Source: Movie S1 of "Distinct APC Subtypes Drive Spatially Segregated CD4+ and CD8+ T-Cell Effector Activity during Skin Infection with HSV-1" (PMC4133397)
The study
The authors infect the flank skin of mice with herpes simplex virus 1 and ask where, and in response to which antigen-presenting cells, virus-specific CD4+ and CD8+ effector T cells are active.

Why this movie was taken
To watch CD8+ effector T cells in infected skin of living, anaesthetised mice by intravital two-photon microscopy. Wild-type mice were infected with HSV.CFP, a recombinant virus carrying CFP-tagged gD protein (cyan, infected cells). Three days later they received in vitro activated GFP+ gBT-I cells (green), CD8+ T cells specific for the viral glycoprotein gB. The second harmonic generation signal (blue) marks the collagen-rich dermal layer. The paper does not identify the long green bars. Single panel, filmed 5 days after infection; the printed clock runs from 0 to 59 min, played at 8 frames per second. Scale bar 30 µm according to the movie caption (the matching still figure gives 50 µm for its bar).

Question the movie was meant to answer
How do the CD8+ T cells move in infected skin, and does their movement depend on where they are relative to infected cells?

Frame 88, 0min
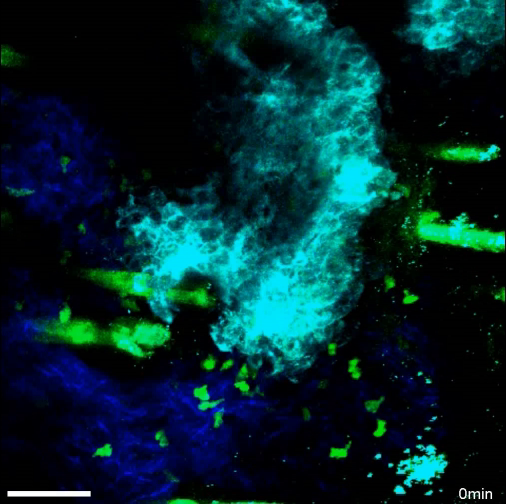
The skin here is fighting a spreading herpes infection, and virus-specific killer T cells have reached the border of an infected patch. HSV-1 replicates mainly in keratinocytes of the epidermis and hair follicles, passing from cell to neighbouring cell. The virus's envelope glycoprotein gD, tagged with CFP, outlines many tightly packed, rounded cells in a honeycomb, as expected for a protein that reaches cell membranes, so this is a continuous infected sheet, probably epithelial. A second lesion lies at the upper right.

The gBT-I cells were activated before transfer, so they can leave the blood and act without further priming. They recognise a gB peptide on MHC class I. In general, effector T cells crawl by actin-driven, amoeboid movement, and antigen recognition can slow or stop them, allowing killing and interferon-γ release. The experiment asks whether proximity to infected cells changes their movement in this way.

At the start, most gBT-I cells lie below the main lesion, some against its edge and others scattered through or over collagen-rich dermis; few are evident within it. Several are elongated or carry a protrusion, suggesting polarised, crawling cells, while others are compact, but one frame cannot show who is moving. The long bars are far too large for T cells and are probably autofluorescent hairs.

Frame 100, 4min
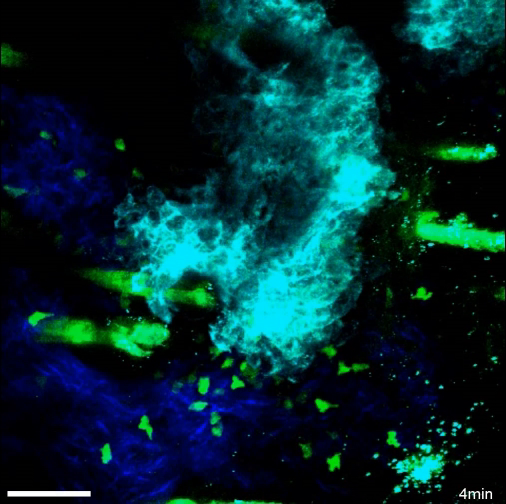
The gBT-I cells split into movers and lingerers, as expected if local cues tune their motility. The clearest mover, in the dermis below and to the right of the main lesion, crawls steadily leftward, roughly parallel to its edge, with a broad front and a thin rear projection. This fits actin pushing the front while myosin contracts the uropod. It covers about 18–30 µm, depending on which scale-bar value is right, or roughly 4–8 µm/min. Another cell crawls along a hair away from the lesion, so not every cell heads toward infected cells.

Several cells against the lower border stay within about a cell length yet keep changing shape, so they are alive and probing. They may be held by gB peptide–MHC contacts, but chemokines, adhesion or tight epithelial packing could also confine them. A dermal cell far from the border also barely advances, so location is not yet a clean predictor. The gD-marked sheet keeps its outline, with no obvious loss of infected cells.

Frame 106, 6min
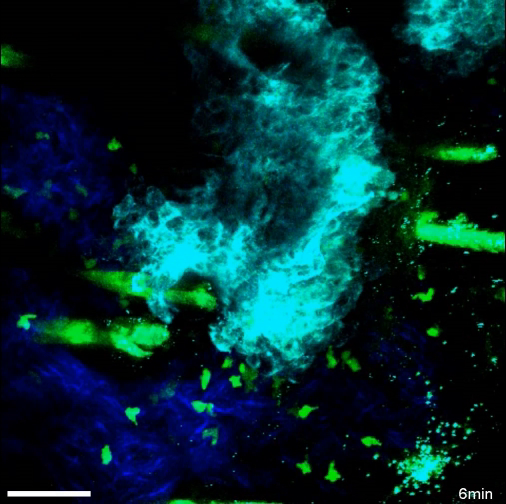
The difference between dermal and border gBT-I cells is becoming clearer, though it is not absolute. The mover below and to the right of the main lesion keeps its leftward course, still trailing its thin rear projection, so its actin-driven front and contractile uropod have held one polarity since the last interval. A second cell, leaving a patch of scattered bright specks whose identity is uncertain, now also crawls leftward by about 9–15 µm. Others in the dermis head up and left or away from the lesion, so there is no shared pull toward infected cells. The cell on the hair continues outward, splitting its front into branches.

Along the lower border, gBT-I cells reshape and rearrange but mostly stay within a cell length, consistent with repeated antigen contact, local retention cues or crowding. Two cells well outside the lesion also linger, so antigen need not be the only brake. A compact cell newly evident to the right probably entered from another depth. The gD-marked sheet keeps its outline, and its upper part brightens, more likely because tissue is settling in depth than because virus has spread in two minutes.

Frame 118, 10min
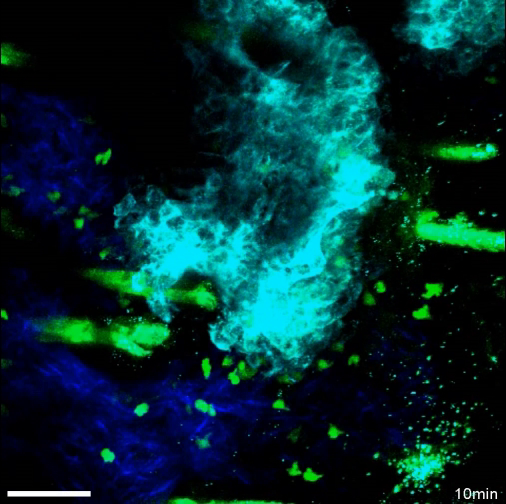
The gBT-I cells are still patrolling unevenly, and the fastest tracked cell is now slowing near infected tissue. The dermal mover gains only about 10–17 µm over roughly four minutes (2.5–4 µm/min), drawing in its long rear projection and becoming compact just below the lesion's lower tip. That could be an early response to antigen or chemokine, but an ordinary pause in amoeboid crawling would look the same. The cell behind it covers about 13–22 µm leftward, so it has not slowed in the same way, and the cell on the hair continues outward to the edge of the field.

Two gBT-I cells come into clear view along the lesion's right flank, and another signal strengthens within the gD-marked sheet. They probably shifted in depth, and the latter may be a T cell entering or overlying infected epithelium. Lower-border cells rearrange locally, one reaching the infected edge. Yet two cells deep in the dermis barely move, so local tissue cues still matter. The infected sheet shows no obvious loss.

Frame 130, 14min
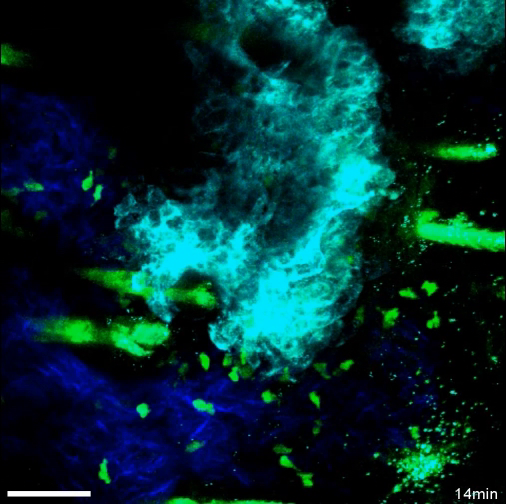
The leading dermal gBT-I mover has nearly stalled near the lesion's lower tip, gaining only about 5–8 µm in four minutes. That strengthens the case for braking near infected tissue, through antigen, chemokine or adhesion. The cell behind it is still polarised, with its uropod trailing, and crawls about 14–23 µm up and left toward the same border. Most lower-border cells again stay within a cell length.

Nearness alone does not arrest them, however. The two right-flank cells meet, overlap and shift outward by about 10–17 µm. Farther out, a cluster resolves into three cells that change shape and separate, probably brief encounters or cells shifting in depth rather than a division. In dermis left of the lesion, two cells converge, while two deeper dermal cells below it remain parked.

The signal inside the gD-marked sheet creeps slightly toward its right margin, supporting a slow T cell within or over infected epithelium. The sheet itself is unchanged.

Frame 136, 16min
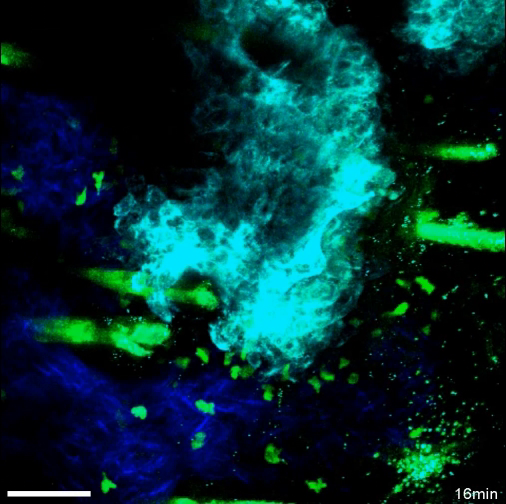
The gBT-I cells keep collecting at the lesion's lower border, where displacement stays small although they remain active. The trailing dermal cell gains another 5–8 µm (roughly 2.5–4 µm/min), shortens and joins the border cells, now slowing like the leader, which has hardly advanced. Two cells slowing at a similar place makes a local cue more likely than chance pauses, but antigen recognition, chemokine and adhesion remain indistinguishable.

On the right flank the overlapping pair separates: one cell heads outward, drawing out a long rear projection and then shortening it, as if a uropod anchored near the infected edge was released by myosin contraction. Its partner fades, probably into another depth. In dermis left of the lesion, two cells slide past each other, so their contact was brief. Two dermal cells below the lesion stay parked.

The signal within the gD-marked sheet fades, so a stably retained T cell there is less certain. The sheet shows no obvious loss.

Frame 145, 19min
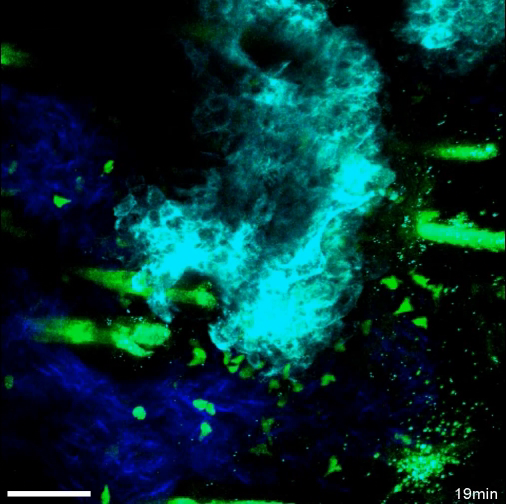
The gBT-I cells continue to crawl freely in dermis and to move only in short steps near infected tissue. Left of the lesion, the two cells that slid past each other now head in opposite directions, about 6–12 µm each, so neither was captured by that contact. Far below the lesion, another crawls steadily up and right by about 10–17 µm (roughly 3–6 µm/min).

At the lower border, one cell reaches the gD-marked edge, lies thin against it, then becomes compact, while another shuffles sideways by about 6–10 µm. The border therefore probably slows cells through brief, renewed contacts rather than fixing them in place, though antigen engagement is not shown.

On the right flank several cells remain near the lesion, some appearing from other depths. A dermal signal lengthens and resolves into two bodies; overlapping cells separating is likelier than division, which remains possible. Another parked dermal cell stays put and rounds up. The infected sheet shows no clear loss.

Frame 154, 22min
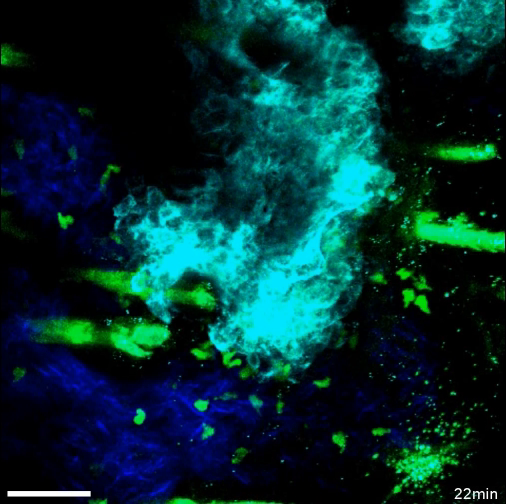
The gBT-I cells keep migrating in dermis, while those beside the lesion regroup locally. Below it, one cell crawls about 9–16 µm toward the border over roughly three minutes. A second moves about 8–13 µm leftward out of the scattered specks, and one left of the lesion stretches and crawls downward. The two parked dermal cells stay put.

The dermal signal that had resolved into two bodies now parts fully: the upper body climbs about 9–15 µm toward the border, trailing a thin rear projection, while the lower one drifts about 7–12 µm to the left. Both are shaped and moving like crawling cells, so two overlapping cells are likelier than a division. Beside one parked dermal cell, a neighbour that had been touching it also detaches, stretches and dims as it slides away, probably into another depth, so that contact held neither permanently.

On the right flank, the loose cells draw into a tighter group, two of them ending almost side by side, and the nearest shifts slightly toward infected tissue. A shared chemokine or local antigen could gather them, but chance crossings could too. At the lower border, cells bend and flatten with little net travel. Some signals at the lower tip merge with the gD-marked edge or vanish, so edge contact cannot be told from a change in depth. The infected sheet keeps its outline.

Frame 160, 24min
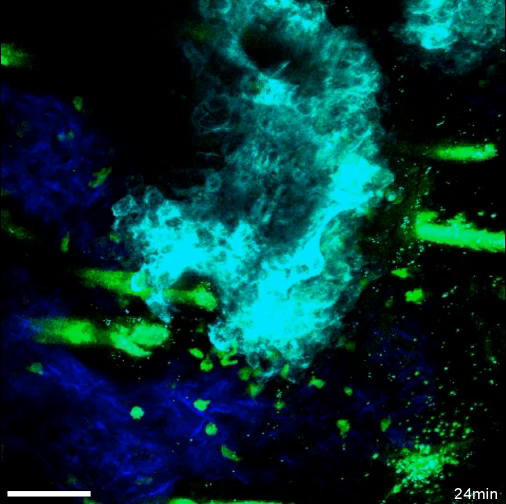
The gBT-I cells keep crawling through dermis, while the right-flank gathering proves short-lived. There, two cells almost side by side become one compact body and another fades, leaving two clear cells where about five had been. Overlap or changes in depth explain this better than loss, and the lack of a stable cluster weakens the idea that a shared cue was holding them together.

Left of the lesion, the cell heading downward narrows and travels about 8–13 µm in two minutes (roughly 4–6 µm/min), while its neighbours move different ways. Below the lesion, one cell gains another 5–8 µm toward the infected border. A second moves upward by a similar distance, trailing a thin rear projection.

At the border itself, one signal resolves into two bodies, probably overlapping cells separating, while others shift only slightly, consistent with continuing local retention. The parked dermal cells remain, one now rounded, so slow cells still occur away from visible infection. The gD-marked sheet shows no clear loss.

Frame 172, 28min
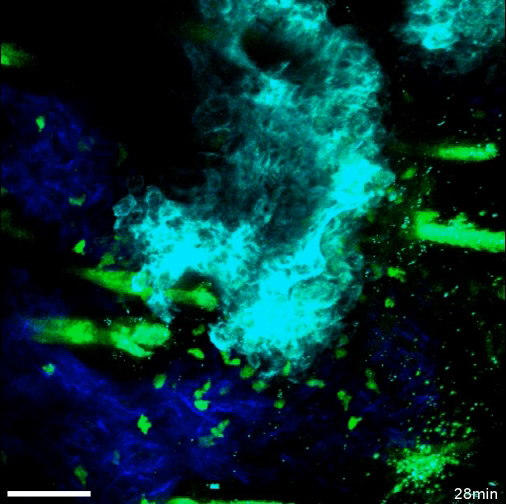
The gBT-I cells keep moving through the dermis, and retention at the infected border now proves reversible. One cell close under the lower edge backs away by about 8–13 µm to lie beside a stationary dermal cell, while most of its neighbours bend and flatten within a cell length. Whatever holds cells there, whether gB recognition, chemokine or adhesion, can evidently be broken.

Below and to the right, two dermal cells apparently slide past each other, one heading away from the lesion and the other toward it, each covering roughly 10–19 µm. A third, nearby, moves slowly at first, then elongates and speeds toward the border, gaining about 16–27 µm overall (4–7 µm/min). Direction still varies between neighbours, arguing against one dominant attractant.

One long-parked, rounded cell loses its round shape and shifts 5–8 µm, so its arrest was probably a pause; the other stays put. On the right flank, the large body fades, probably into another depth. The gD-marked sheet shows no clear loss.

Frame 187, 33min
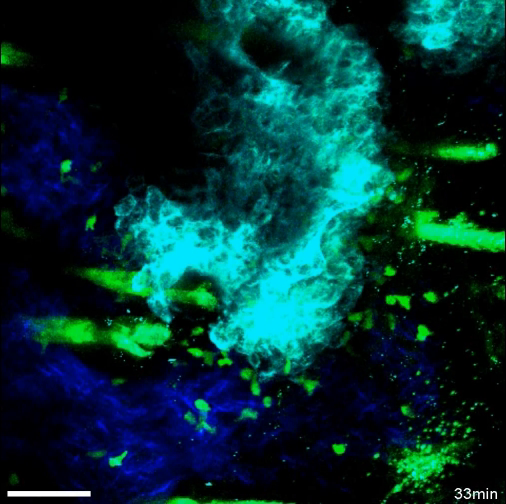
The gBT-I cells are reaching the infected border and slowing there while dermal cells stay fast. Below the lesion, one crawls about 13–23 µm toward the edge, meets a border cell and overlaps it; their signals end almost as one body. Other lower-border cells mostly bend, lengthen or shift within a cell length.

Further from the lesion, one dermal cell crawls steadily outward by about 16–26 µm (roughly 3–5 µm/min), another retreats by 11–19 µm, and a third advances toward the border. Left of the lesion, three cells now move broadly upward by 9–22 µm, perhaps following shared collagen or a local cue, though the trend may be chance.

On the right flank, several cells reappear beside and outside the lesion, some entering from outside and others probably from another depth. Renewed gathering means the earlier dispersal did not rule out a shared cue; antigen, chemokine and adhesion all remain possible. The gD-marked sheet shows no clear loss.

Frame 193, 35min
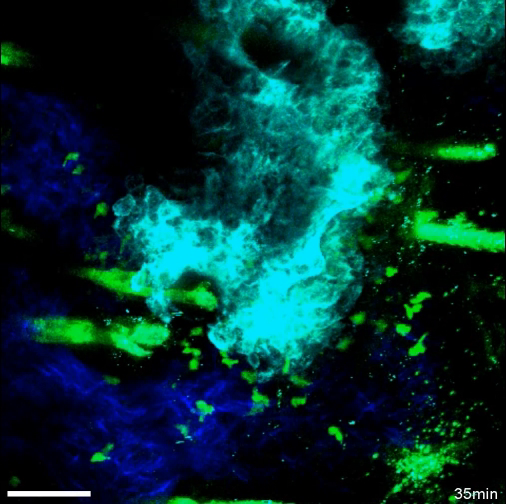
The gBT-I cells at the infected border are again pairing and parting rather than settling. The two that had nearly become one body below the lesion separate within about a minute. One flattens against the gD-marked edge while the other backs away by about 6–10 µm, so the arriving cell's slowdown was not a lasting arrest. Just to the left, three cells draw into one clump, through shared retention, crowding or chance overlap.

Right of the lesion, a branched cell crawls outward to meet a neighbour, and another stretches a long projection as its body shifts about 5–8 µm away. Arms in several directions suggest probing without a fixed polarity. A round cell there fades and another brightens, probably depth changes.

In dermis, one cell elongates and moves 6–10 µm toward the border (roughly 3–5 µm/min), while another, far below the lesion, travels a similar distance leftward. One parked cell still holds its place. Net speeds near and far overlap over these two minutes, so the contrast rests on longer tracks. The infected sheet is unchanged.

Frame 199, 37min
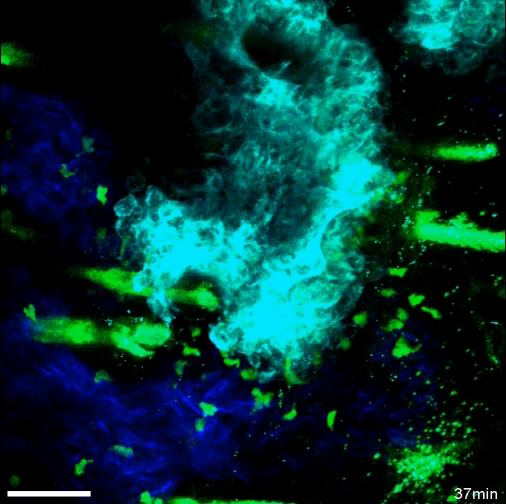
The gBT-I cells are still forming and breaking brief associations, now as often in dermis as beside the infection. Far below the lesion, two nearly overlapping bodies part in opposite directions, about 6–10 µm each in roughly two minutes (3–5 µm/min). Left of it, two neighbours also split, one gaining 8–13 µm. Such pairing without visible infected cells suggests many contacts are chance crossings rather than antigen-driven clusters.

On the right flank, the outer pair joins and then separates, one cell narrowing as it heads outward. The cell with the long projection withdraws it, broadens and shifts 5–8 µm back toward infected tissue, so its outward reach was exploratory rather than committed.

Below the lesion, one dermal cell advances 5–9 µm toward the border while another retreats 6–10 µm. Nearer the edge, the three-cell clump loosens, while other cells spread arms with little net travel, still consistent with local, reversible retention. The gD-marked sheet shows no clear loss.

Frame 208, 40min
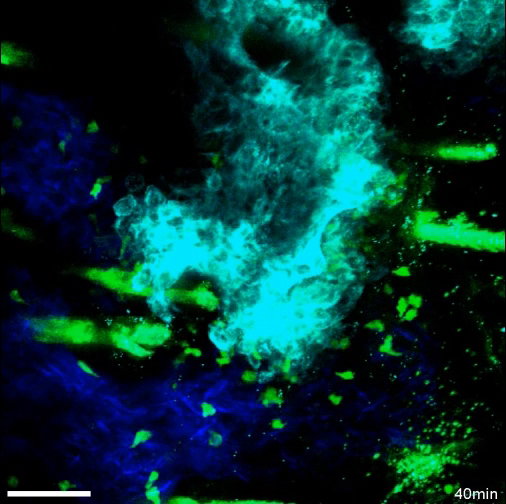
The gBT-I cells are again gathering and leaving at the infected margin, so retention there stays reversible. At the lesion's lower tip, a dim cell brightens as it emerges from the gD-marked edge and crawls outward about 11–19 µm (roughly 4–6 µm/min). Such a clean exit means contact with infected tissue need not cause lasting arrest, though the cell may have lain at a different depth from the infected cells.

Another cell leaves the right flank by 6–10 µm, while the branched cell beyond it crawls a similar distance inward, trailing a rear projection. Farther out, several cells close into a compact, lobed group. Adhesion, local antigen on an unlabelled presenting cell, or overlap could explain this.

In dermis, one cell advances 7–12 µm toward the border. Below the lesion, a cell slides 7–12 µm away from its stationary neighbour, which stays parked. Farther left, two others move apart. The infected sheet shows no clear loss.

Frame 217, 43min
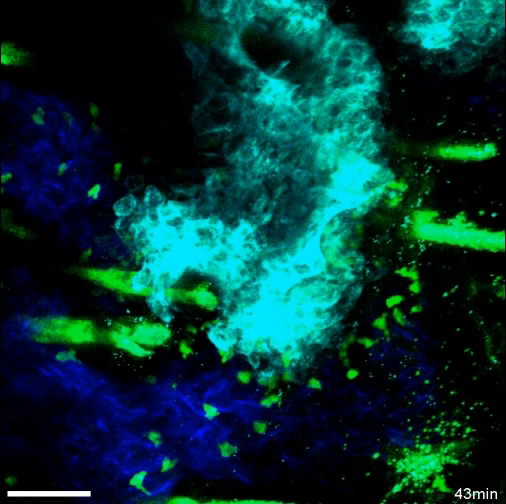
The gBT-I cells outside the lesion's right flank break up the compact group almost as fast as they formed it, so it was a brief crowding, not a lasting cluster. Within about a minute its lobes give way to one clear body, which then shifts roughly 6–9 µm toward infected tissue. The branched cell draws in its arms and appears to resolve into two bodies, probably overlapping cells. Others appear nearby, leaving a loose string of cells.

Higher up, at the upper right edge, the cells behave differently: T-cell bodies above and below a small rounded gD-marked body brighten and close toward it. This is the clearest close approach to infected material so far, though overlap in depth cannot be excluded.

One dermal cell crawls 9–16 µm (roughly 3–5 µm/min) to the lower border. The cell that left the lower tip barely advances and rounds up, so its exit was a short step followed by a pause near infection, where chemokine or adhesion could act without direct antigen contact. Lower-edge cells mostly stay local.

Farther below, two touching dermal cells part by about 8–13 µm each, while the parked cell keeps its place. T-cell-like signal in the sheet's right margin grows steadily, but entry cannot be told from a change in depth. The sheet shows no clear loss.

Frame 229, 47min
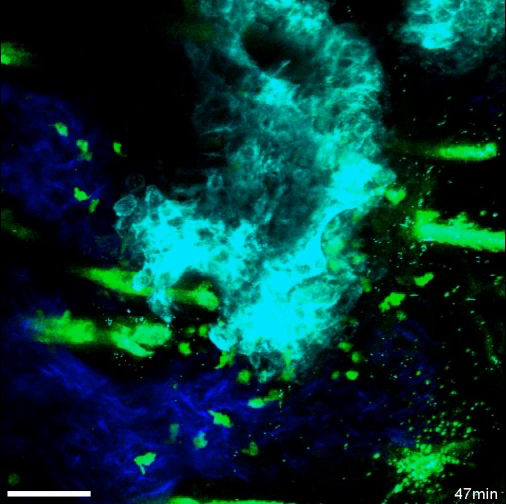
The gBT-I cells show the near/far contrast fairly clearly over these four minutes. In the dermis left of the lesion, one travels upward, alongside but outside the infected margin, by about 18–30 µm (4–8 µm/min), while two others move 10–17 µm toward the lesion. Below it, one crawls about 14–24 µm toward the border. By contrast, several cells at the lower edge barely move, and the cell that left the lower tip stays parked and rounded, flexing only briefly.

At the upper right edge, the two T-cell bodies flanking a rounded gD-marked body join into one crescent wrapped against it. A tightened, lasting contact like this is what antigen engagement would look like, but no signal here reports recognition, and the cells may lie above or below the gD-marked body.

Closeness still does not guarantee arrest: another cell slides leftward beneath the lower tip by 15–25 µm to meet a neighbour. It is probably still searching, or running just beneath the infected layer.

On the right flank the loose string collapses within about a minute into one lobed body, which reshapes in place, so crowding there recurs. Rounded T-cell-like signals become clearer within the sheet's right margin, from entry or a depth change. The gD-marked sheet shows no clear loss.

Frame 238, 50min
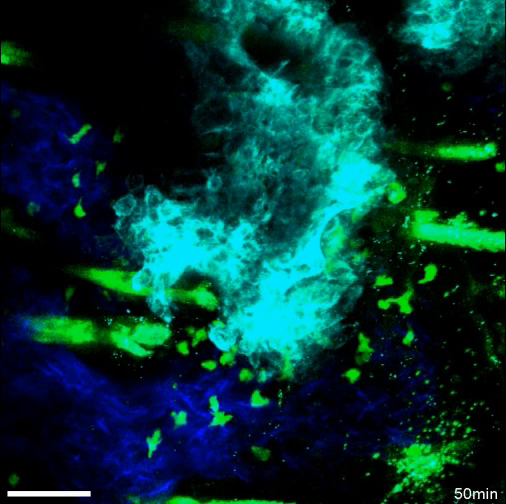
The gBT-I cells keep up the near/far contrast: dermal cells advance while most border cells reshape in place. Below the lesion, one dermal cell crawls about 14–24 µm toward the border (roughly 5–8 µm/min), apparently crossing over a neighbour that barely moves, and two others advance 5–12 µm the same way. Left of the lesion, another travels 14–23 µm upward alongside the margin, while two neighbours overlap and end as one elongated body.

The cell that slid beneath the lower tip now merges in outline with the neighbour it met and stays there, so its fast run also ended near infected tissue. The parked tip cell hardly shifts, and the crescent-shaped cell at the upper right edge stays wrapped against its gD-marked body. Recognition, chemokine and adhesion remain possible brakes.

Retention is still escapable: one cell brightens at the right gD-marked edge and crawls 7–11 µm outward. Beyond it, the lobed body stretches into several arms, probably probing or overlapping cells, while a smaller cell heads away. T-cell-like signals in the right margin shift about without fading overall, so whatever brought them there persists, but entry is still unproven. The infected sheet shows no clear loss.

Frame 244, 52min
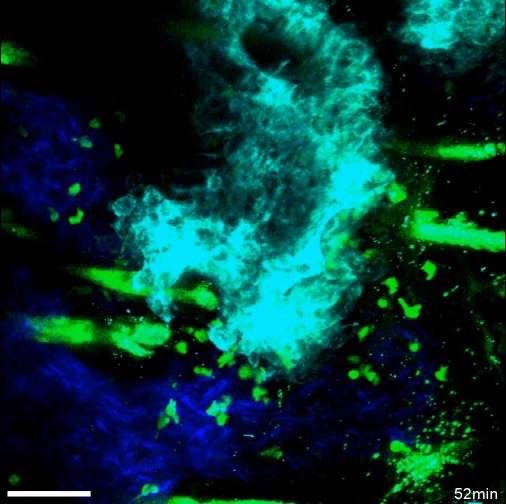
The gBT-I cells are still meeting and parting around the infected patch. Beyond the right flank, the many-armed body resolves within about a minute into a round cell that stays put and a larger one that crawls outward about 4–7 µm, trailing a thin projection. The arms were therefore partly overlapping cells. Nearer the lower tip, a dim cell joins its neighbour, then the group loosens into three bodies within two minutes, too briefly to suggest a stable cluster.

In dermis below the lesion, one cell crawls 9–15 µm up to a slower neighbour, while the merged pair left of the lesion separates again.

The cell that left the right gD-marked edge slows but still gains 3–5 µm outward, so it has not been recaptured. The tip cell stays parked without touching visible gD, and the cell at the upper right edge stays pressed against its gD-marked body, so cells can halt both with and without apparent contact with infected cells. Faint gD-marked outlines become clearer at the right margin; a small depth shift is likelier than viral spread in two minutes. The sheet shows no clear loss.

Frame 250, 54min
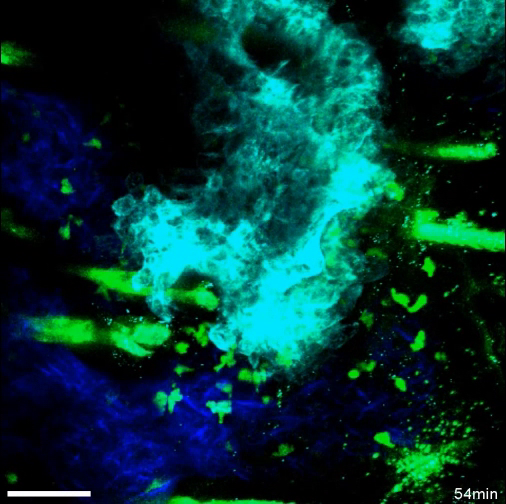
The gBT-I cells are still exchanging places around the infected border, some arriving as others leave. The three-body group near the lower tip loosens further: one cell crawls outward about 10–17 µm in two minutes (roughly 5–8 µm/min), while its round neighbour does not move. Two cells side by side thus behave differently, so a shared chemokine alone is a weak explanation. Each cell's own contacts or activation state probably matter too.

Below the lesion, one cell advances 6–10 µm and ends against a border cell, and a dermal pair moves a similar distance toward the edge, resolving into two bodies. Left of the lesion, another cell crawls 6–10 µm downward.

On the right flank, the cell that had left the gD-marked edge moves on outward by another 6–10 µm to meet an elongating neighbour, so its departure was genuine and its slowing only a pause. The round cell between them and the lesion fades, probably into another depth. At the upper right edge, a different cell keeps its place against a rounded gD-marked body, so release and retention occur along the same margin. The gD-marked sheet shows no clear loss.

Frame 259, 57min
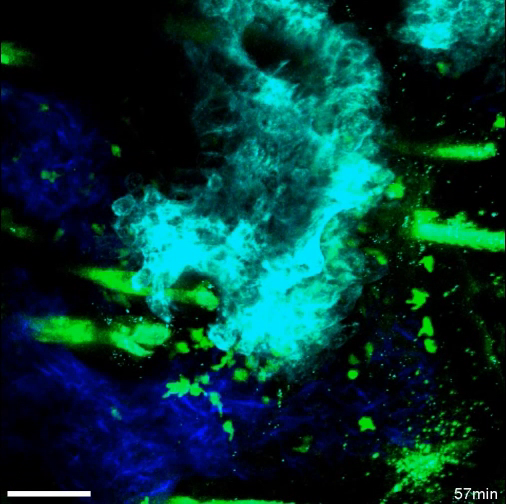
The gBT-I cells are still closing on the lower border from the dermis, while one cell clearly leaves it. Far below and right of the lesion, one cell lengthens, then rounds up after crawling about 9–15 µm toward infected tissue (roughly 3–5 µm/min). Another rises 7–11 µm toward a lower-left pair, which itself shifts up and closes on neighbours, forming a loose chain. Against this flow, the cell that had left the group near the lower tip goes on outward another 10–17 µm in two minutes, then is lost, probably to another depth. Left of the lesion, too, one cell crawls 8–14 µm inward while another moves a similar distance away, so attraction is not uniform.

Close to infection, the round cell near the lower tip and the one against the upper right edge hardly move, consistent with continued braking. Cells along the lower edge resolve into several rounded bodies, from local rearrangement or depth change.

On the right flank, two cells join into one curved body that turns spiky without travelling. T cells also become clear at the lower margin of the second lesion, so this focus is being visited as well. The gD-marked sheet shows no clear loss.

